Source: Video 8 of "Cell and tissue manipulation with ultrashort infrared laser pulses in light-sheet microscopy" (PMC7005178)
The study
The authors combine a femtosecond infrared laser with a multiview light-sheet microscope, so that chosen regions of living Drosophila and zebrafish embryos can be ablated, cauterized or photoactivated while the sample is imaged in 3D.

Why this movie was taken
It belongs to the optogenetics tests. A Drosophila embryo around gastrulation expresses membrane-anchored CIBN::pmGFP and mCherry-CRY2::dOCRL. Light makes CRY2 bind CIBN, bringing the phosphatase domain of OCRL to the plasma membrane, where it is meant to deplete PI(4,5)P2 and thus cortical F-actin. A rectangle on the mid-ventral side was activated by two-photon excitation; the yellow box in the first frame presumably marks it. Left: cylindrical (unrolled) projection of the embryo surface in grey; the channel is not stated. Right: cell tracking of the same embryo, black at the start; lines are presumably tracks coloured by speed, as stated for the companion movie (maximum 0.12 µm/s). Clock: 00:00 to 16:00, read as minutes:seconds. Scale bar 100 µm.

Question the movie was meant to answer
How do cells inside and outside the activated region change shape and move over time across the embryo surface?

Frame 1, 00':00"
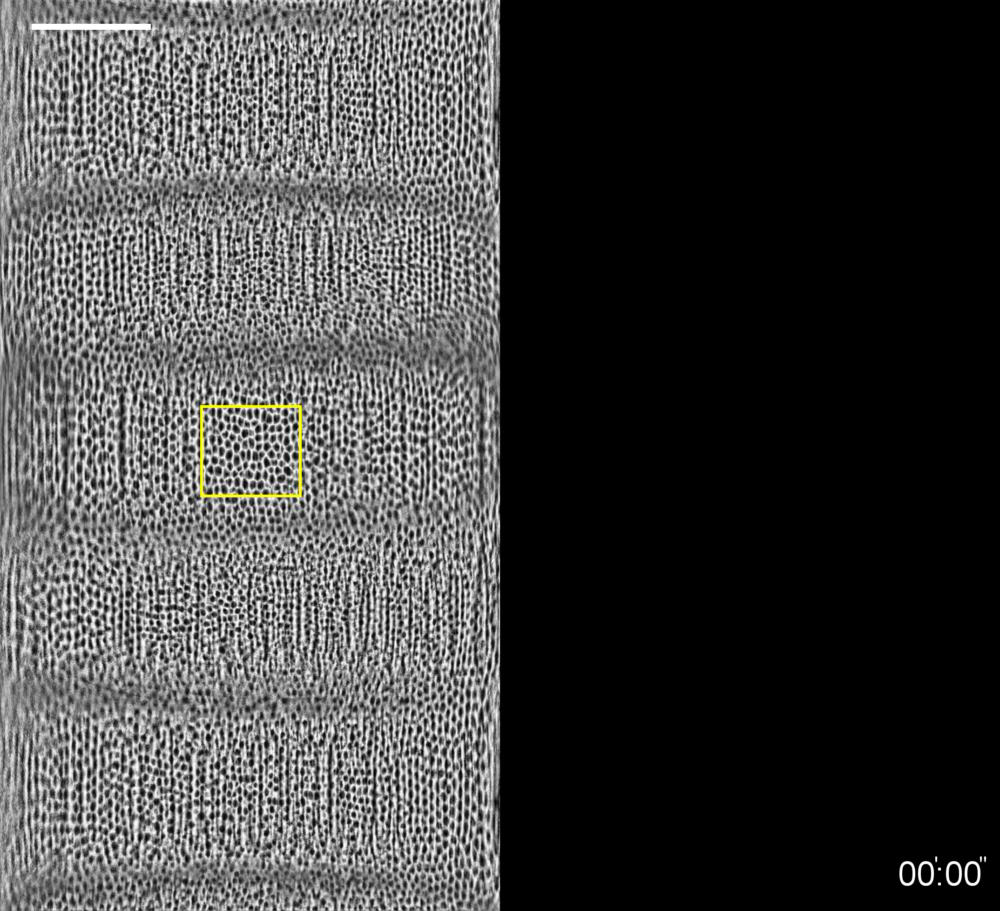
The embryo is a single-layered epithelium of several thousand cells wrapped around the yolk, at or just before the start of gastrulation. In wild-type embryos, mid-ventral mesoderm precursors contract apical actomyosin, which is anchored to adherens junctions. Tension passes from cell to cell along the embryo, lateral cells stretch toward the midline, and the ventral tissue folds inward as a furrow. Cortical actin depends partly on PI(4,5)P2, so recruiting the OCRL phosphatase to the membrane should weaken contractility in the illuminated cells. The experiment asks whether this local loss stops those cells constricting, and how neighbours that can still pull then deform and move them.

For now the sheet looks uncommitted. Cell outlines form a continuous mesh, and the cells in the presumed activation box, roughly 85 by 80 µm, have open, fairly even apices with no constricted midline row. No ventral or cephalic furrow is evident. The hazy bands running head to tail are probably seams between views rather than folds, cells near the poles are stretched by unrolling, and a strip of dorsal tissue is drawn twice, once at each edge. This channel does not report OCRL, but in the companion 3D view of the experiment the membrane signal is already enriched in the box at 00'00", so recruitment has probably begun. With no tracks drawn yet, motion is still unknown.

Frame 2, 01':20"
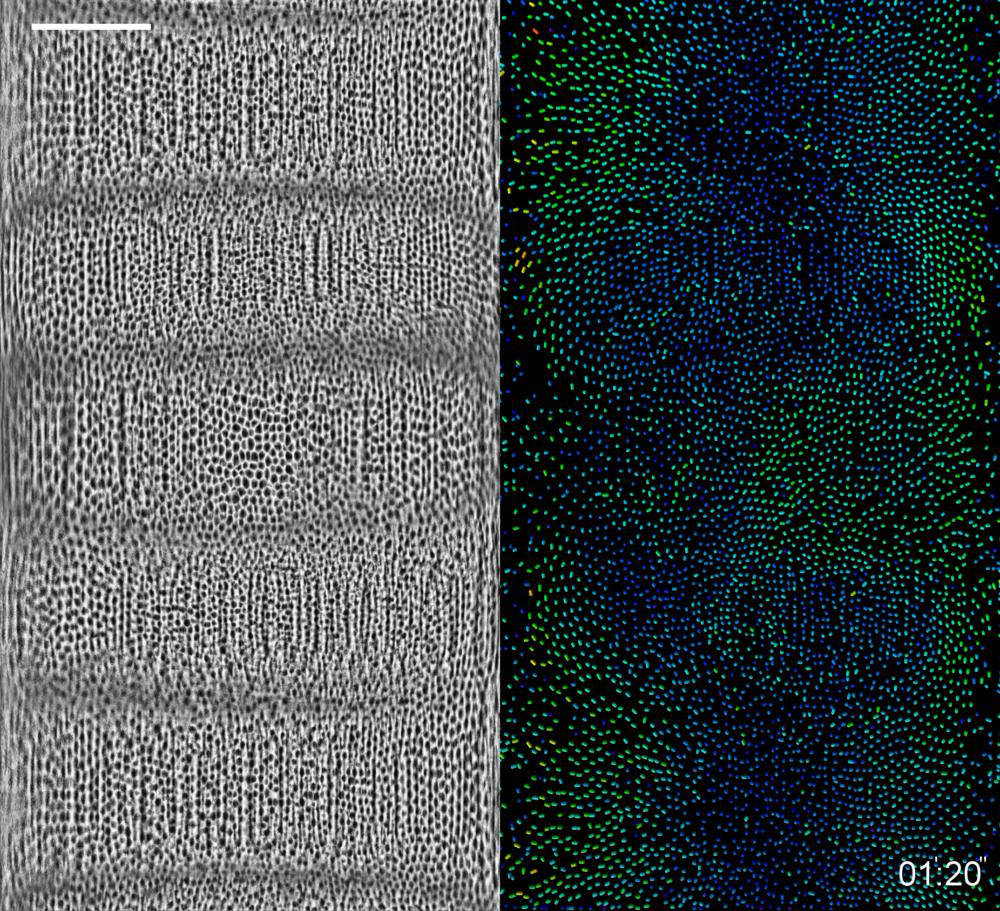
The sheet has started to move as a connected tissue: cells spread away from the ventral side and gather dorsally, while the ventral cells stay at the surface. After 80 seconds nearly every cell carries a short track, at most a few micrometres long. Neighbours share direction and speed, as expected of cells coupled through adherens junctions. The tracks carry no arrowheads, but the shift of the cell outlines gives the direction: dorsal cells toward the head move tailward at about 1.5 µm/min, dorsal cells toward the tail move headward at about half that, and the dorsal cells at mid-length, between them, barely move. Ventral cells are a little faster than these, particularly at and just beyond the posterior end of the activated patch. High speeds near the poles are less reliable because unrolling stretches distances there.

Cells in the patch still have open, roughly isotropic apices. Those beyond its ends are not yet gathering; tissue there is spreading slightly too, so nothing suggests that neighbours are pulling on a weakened patch. OCRL's effect is not yet separable from constriction that has not begun. No furrow has formed.

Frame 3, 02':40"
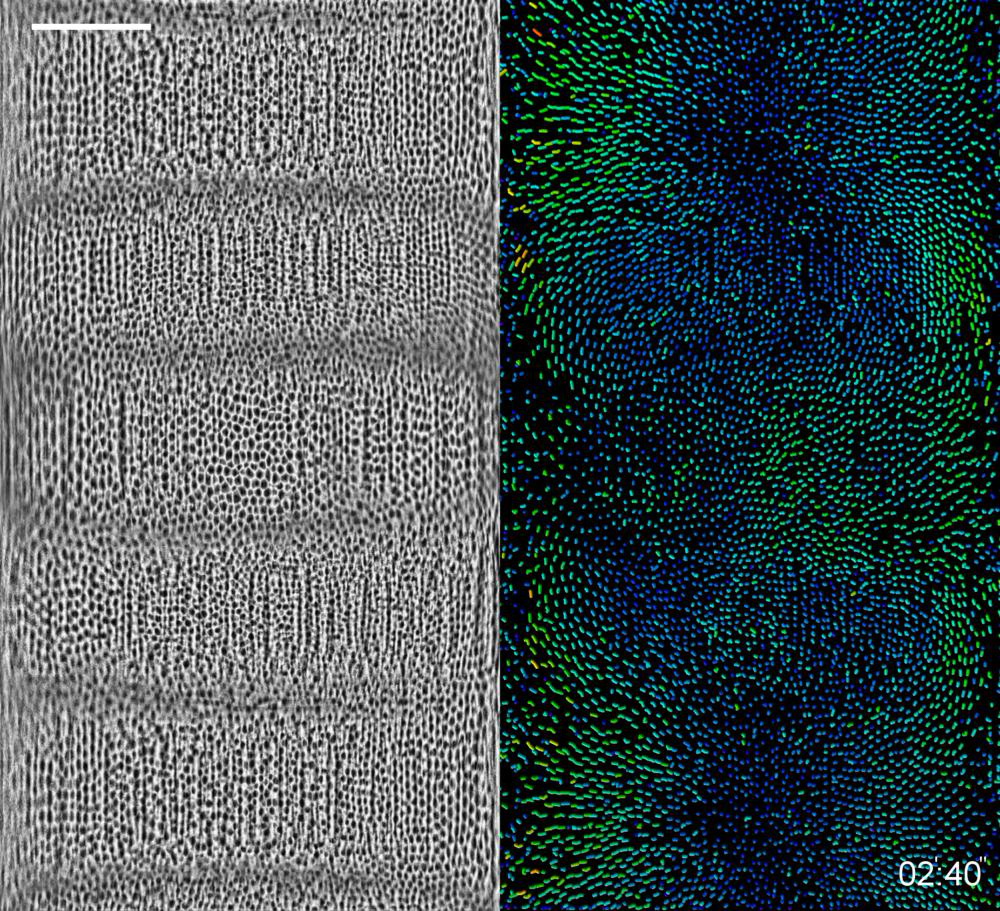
The epithelium keeps flowing steadily, as one connected sheet, from the ventral side toward the dorsal side. Most tracks have lengthened with little change of speed or heading, so the motion is sustained rather than jitter. On both flanks the tracks bend in smooth arcs: near the two ends cells climb dorsally at roughly 1 µm/min, then turn along the head–tail axis and close on dorsal mid-length, which acts as a nearly still sink. This mirrored pattern does not fit simple drift or rolling of the embryo. It matches the flow of wild-type embryos well before the ventral furrow, a ventral source and dorsal sink attributed to more basal myosin dorsally than ventrally [PMC5843464]; myosin is not imaged here, so that cause is borrowed.

On the ventral side, cells in the activated patch remain at the surface with open apices and are moving slightly apart. Those beyond its posterior end also spread, moving obliquely or along the head–tail axis rather than converging on the midline. The patch is therefore behaving like the rest of the ventral side, and with no constriction or furrow anywhere, OCRL's effect remains unproven.

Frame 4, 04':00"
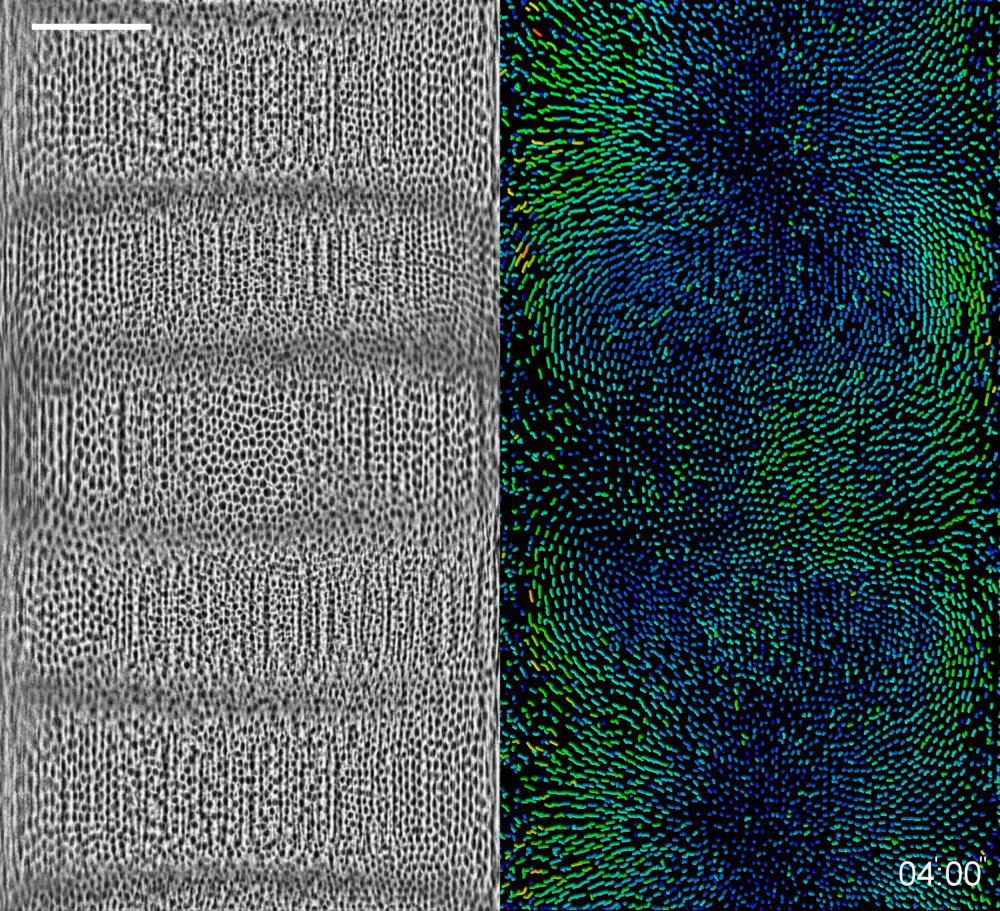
The epithelium continues the same dorsalward flow without switching into a faster phase. Tracks lengthen along their earlier headings, and the arcs on both flanks now read as slow, roughly mirrored circulations, with dorsal mid-length cells still almost stationary while tissue from both ends closes on them. Smoothness over hundreds of cells indicates that forces are shared through junctions or the underlying yolk, rather than cells migrating individually.

Ventrally, the activated cells stand out more clearly as an island of open, rounded apices. They are spreading somewhat faster than before, while cells beyond both ends still spread rather than gather, and tracks beyond the posterior end fan toward that pole and the flanks instead of closing on the midline. The island lies at the surface, consistent with OCRL lowering apical contractility, though an unfolded, not yet contracting ventral side elsewhere means that gastrulation simply has not started. Dorsal and lateral cells form similar narrow-looking dorsoventral rows, so narrowness beside the patch is weak evidence that those neighbours are contracting and stretching it.

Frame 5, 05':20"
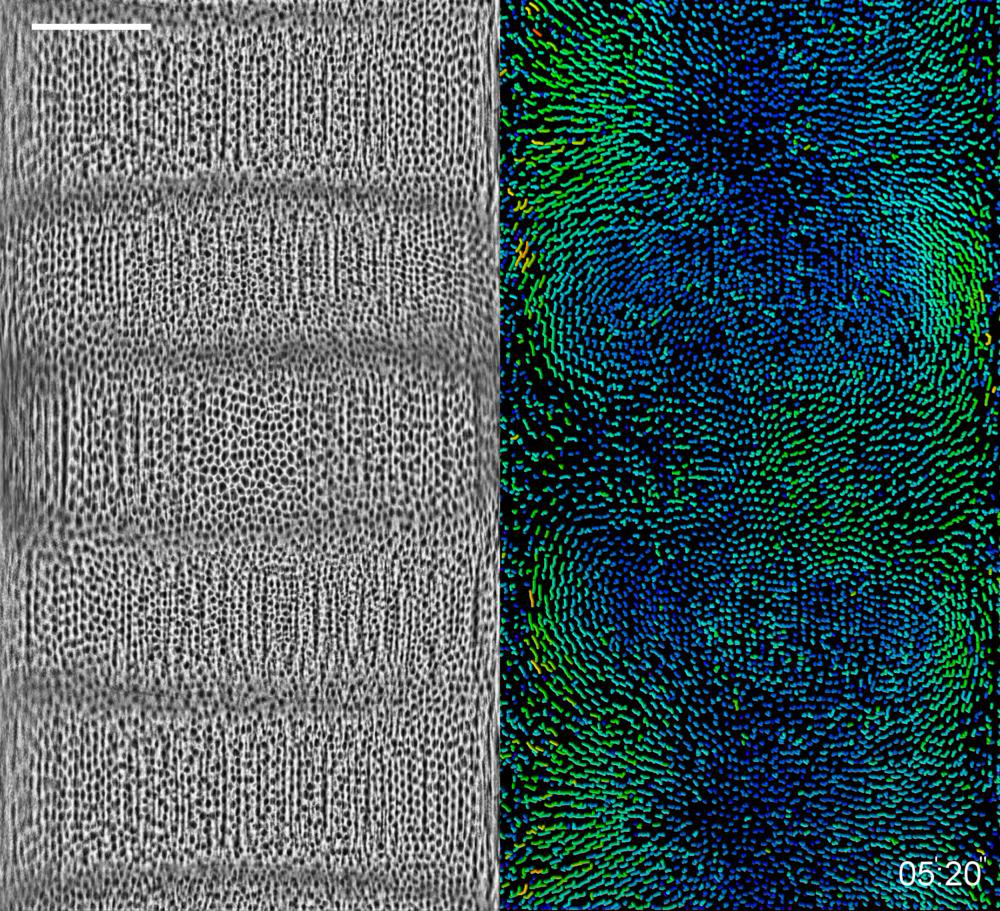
The epithelium changes its motion for the first time: tracks that were smooth now carry a kink or hook at one end. Dorsal, lateral and ventral cells kink together, many gaining a short step along the head–tail axis. Such a simultaneous, widely shared step is hard to explain by OCRL acting in one patch. It more likely reflects the embryo or its yolk shifting slightly within the eggshell, or a registration step. My earlier argument against drift therefore holds for the slow, mirrored circulations, which persist beneath it, but not for this interval.

Ventrally, the activated cells remain at the surface as an island of open, polygonal apices. Just beyond the faster end, apices look smaller and less distinct than before, so neighbouring cells may be starting to constrict, though slight sinking or lost focus would look similar. With no midline furrow yet, the patch's failure to fold still cannot be credited to OCRL.

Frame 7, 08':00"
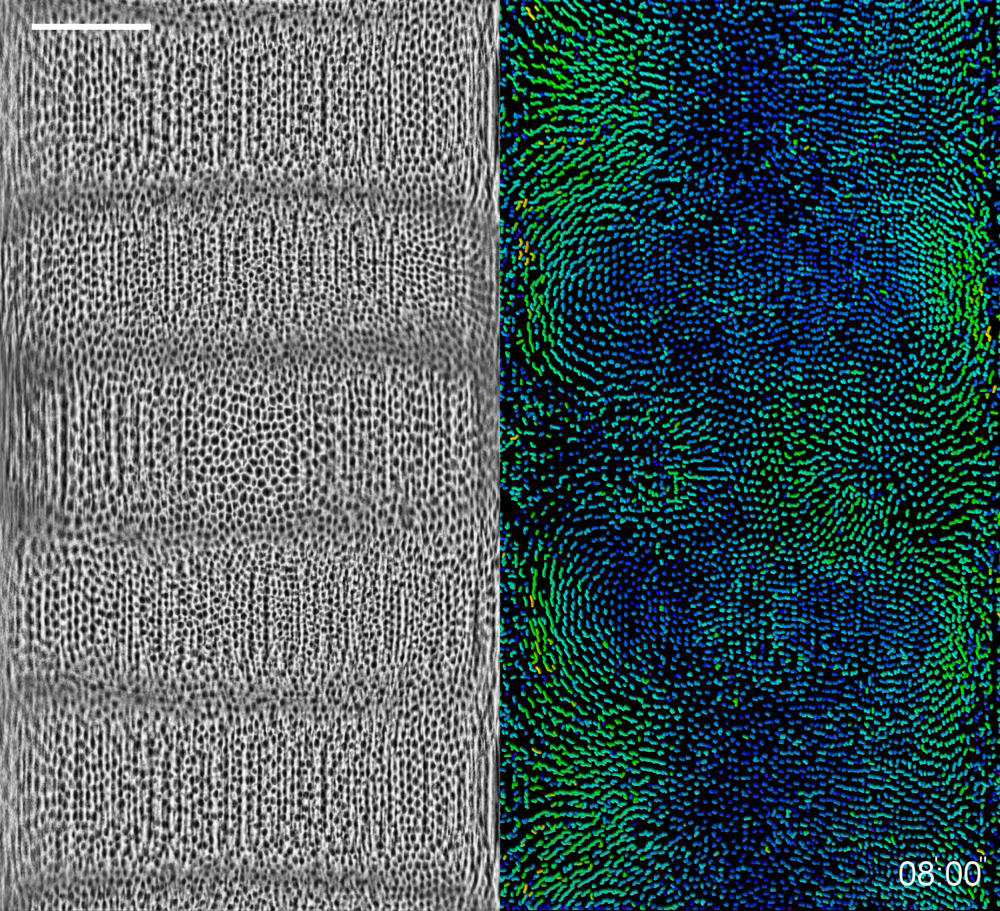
The ventral epithelium has switched from spreading to gathering beyond the activated patch, while the dorsalward flow on the flanks fades. Between 05'20" and 08'00" cells begin to close on two places on the midline, one beyond each end of the patch, and the outlines show that they approach these places rather than leave them. The activated cells lie between the two, still at the surface with open, irregularly polygonal apices, and are drawn slightly apart; motion through the middle of the patch is slower than at its ends. Some tracks near the ends now run toward the midline rather than along the axis. Beyond the posterior end, cell outlines remain small and hazy.

This fits unactivated mesoderm beginning to contract, with OCRL-weakened cells failing to join in and being stretched. With the same optogenetic pair, activated mid-ventral cells failed to constrict and were pulled out along the head–tail axis, while their neighbours hyper-constricted [PMC4683098]. No furrow has formed. The flank circulations now run at roughly half their early speed. Hooks are less obvious and the embryo has moved part of the way back, so the shared step at 05'20" was transient. Tracks probably show only a recent time window, which makes my earlier reading of their lengthening as sustained motion less secure.

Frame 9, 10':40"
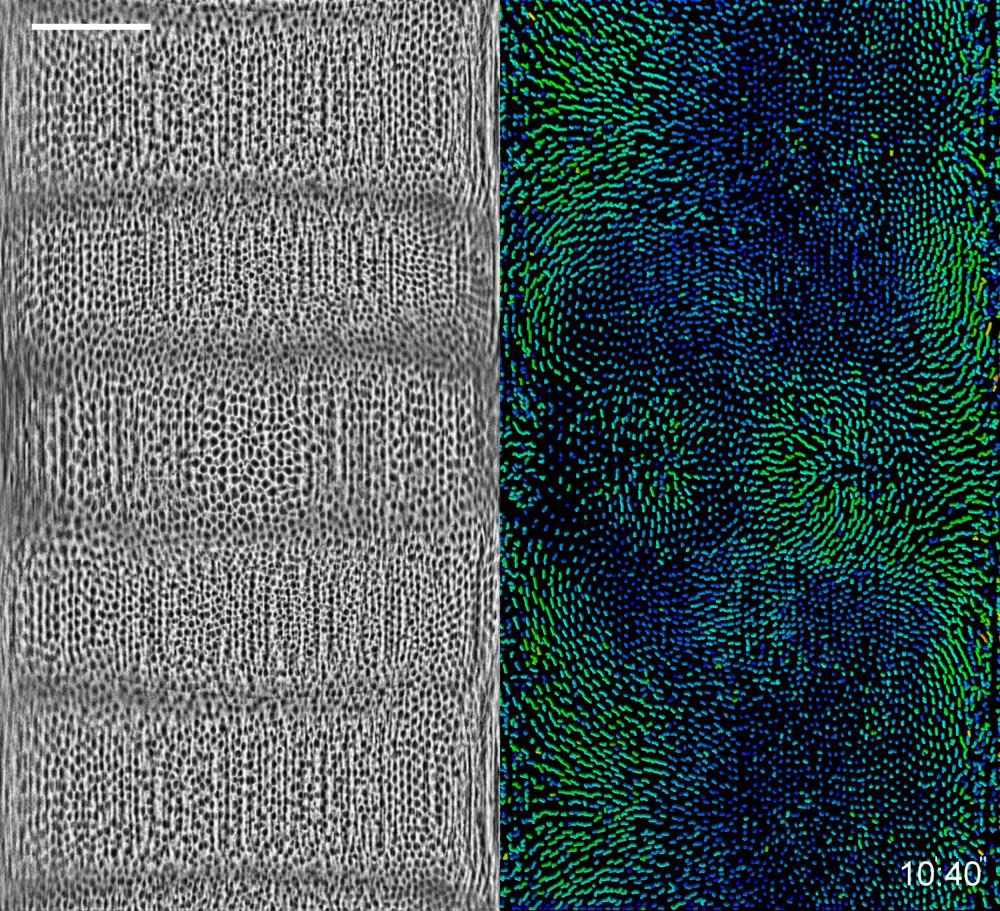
The ventral epithelium is separating into two mechanical behaviours: cells beyond each end of the activated patch are gathering, while the activated cells yield between them. Tracks there now arrange around two centres on the midline, the stronger at the posterior end, and the cell outlines move into both, so these are sinks rather than sources. Motion is slowest between them, inside the patch. Activated apices are clearly wider than before: the patch area now holds about a quarter fewer cells than at 04'00", and the widening is mostly along the head–tail axis, toward the two sinks. They border abruptly on narrow, dorsoventrally elongated cells at the posterior end, while small, hazy apices have appeared at the anterior one.

Unactivated mesoderm is therefore probably constricting, with OCRL-weakened cells stretched because they cannot resist. Yet no furrow has formed. The earlier flank circulations have weakened to less than half their first speed; the arcs still drawn there partly record older motion.

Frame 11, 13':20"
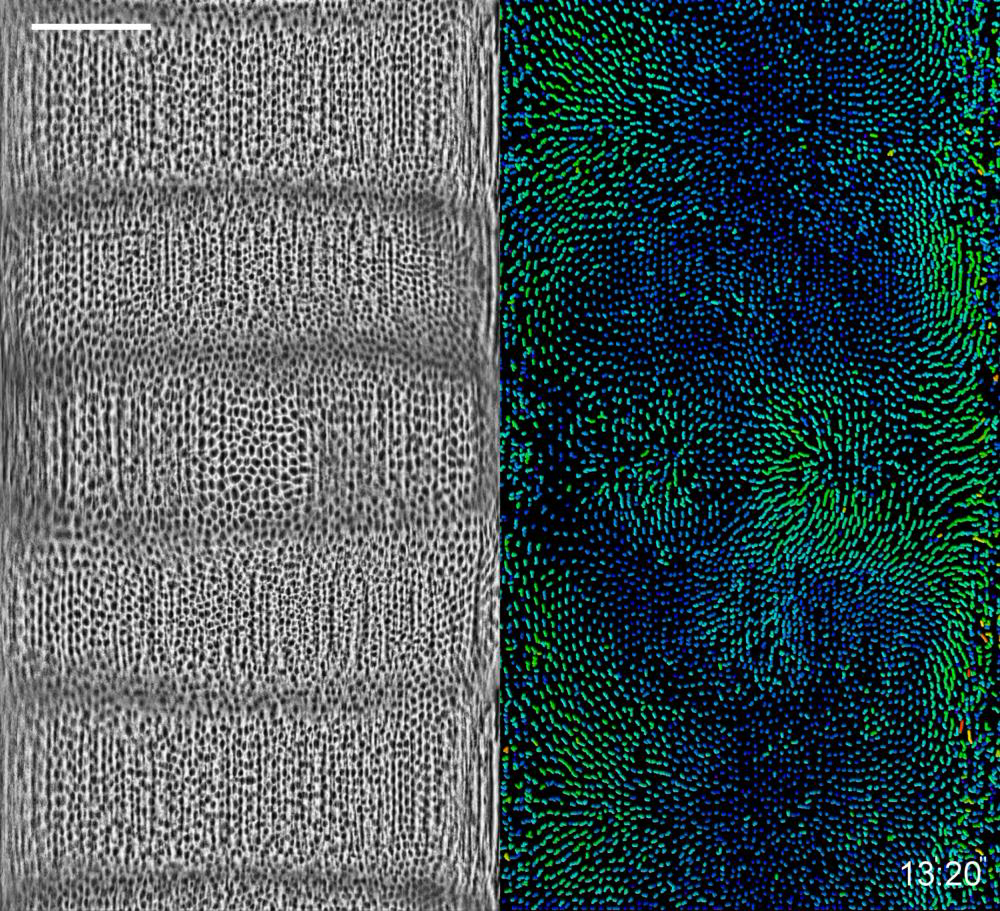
The unactivated mesoderm is pulling tissue in around the patch while the activated cells stay open. Beyond the posterior end, the narrow, dorsoventrally elongated cells have given way to a hazy field of small apices with a sharp border against the patch, and the stronger sink sits on it. The sink at the anterior end has strengthened until the two are nearly matched. Small apices where cells converge indicate apical constriction; the blurring may mean the apices are sinking, though lost focus would look similar.

Activated cells remain wide and polygonal, but they have stopped widening, as if the OCRL-weakened cortex has come to balance the neighbours pulling on it. Lateral cells on both flanks now move toward the ventral midline, the reverse of their early dorsalward flow, and faster on one flank than the other, so tension is probably passing outward through junctions. No continuous furrow has formed, so invagination remains unproven. Between 12'00" and 13'20" the dorsal cells near the posterior pole also start moving headward again, at about 0.7 µm/min, after several minutes nearly at rest.

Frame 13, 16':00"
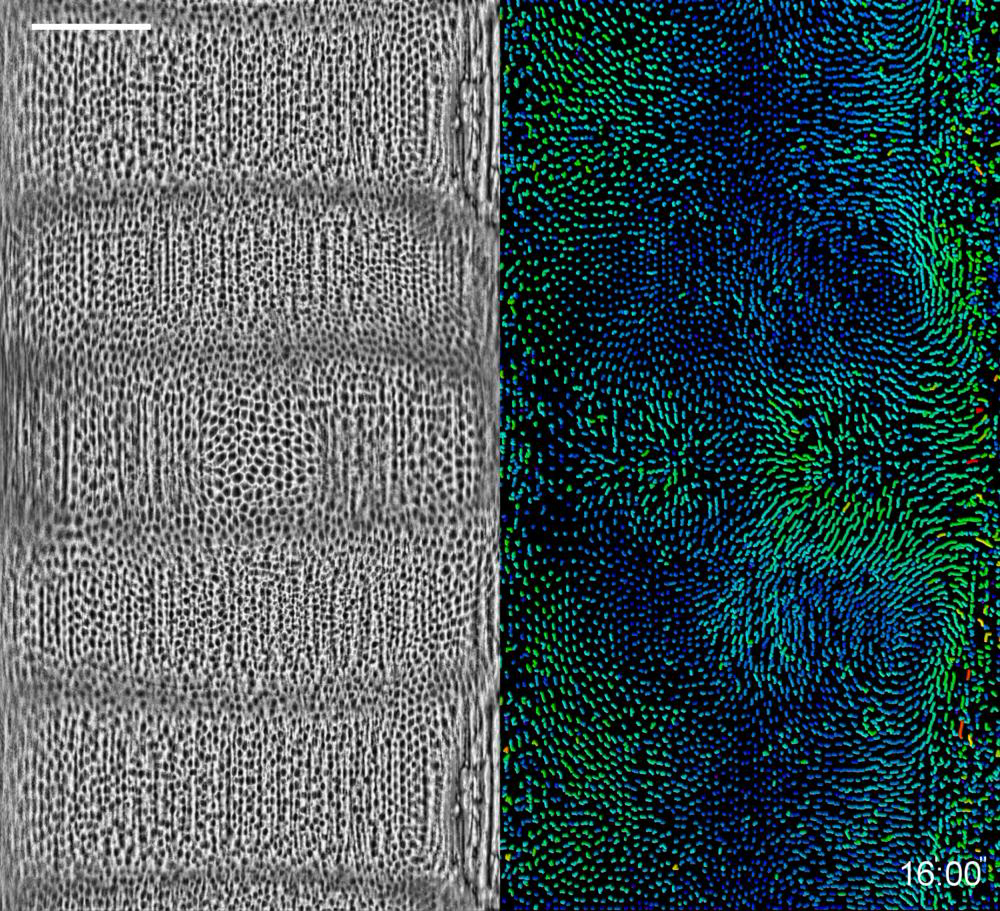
The posterior end is now moving strongly as a second, larger movement beside the ventral one. Elongated and rounded profiles have appeared on its dorsal side, and dorsal cells there travel headward at up to about 1.3 µm/min while ventral cells near the same pole travel tailward at up to about 1.6 µm/min. Tissue is thus wrapping around the pole onto the dorsal side. In wild-type embryos the posterior midgut primordium carries the pole cells dorsally at about this stage, and the companion 3D view of this experiment shows the pole cells shifting dorsally, so the rounded profiles are probably pole cells, although unrolling distorts shapes so near the pole. Circulation between these opposite streams is clearest on one flank, as expected if that displacement drags the connected epithelium.

Ventrally, the activated cells are still broad and open at the surface, now between narrow, dorsoventrally elongated cells at both ends, and cells keep closing on both sinks. Contracting neighbours stretching an OCRL-weakened patch remains the best reading. No continuous furrow has opened within 16 minutes, consistent with earlier work in which activating about 75 mid-ventral cells arrested invagination of the whole mesoderm [PMC4683098]. Lateral cells head toward the midline and the posterior at once, so ventral pull and posterior movement probably both act on them. Without an unactivated control in this movie, OCRL's specific effect remains inferred.

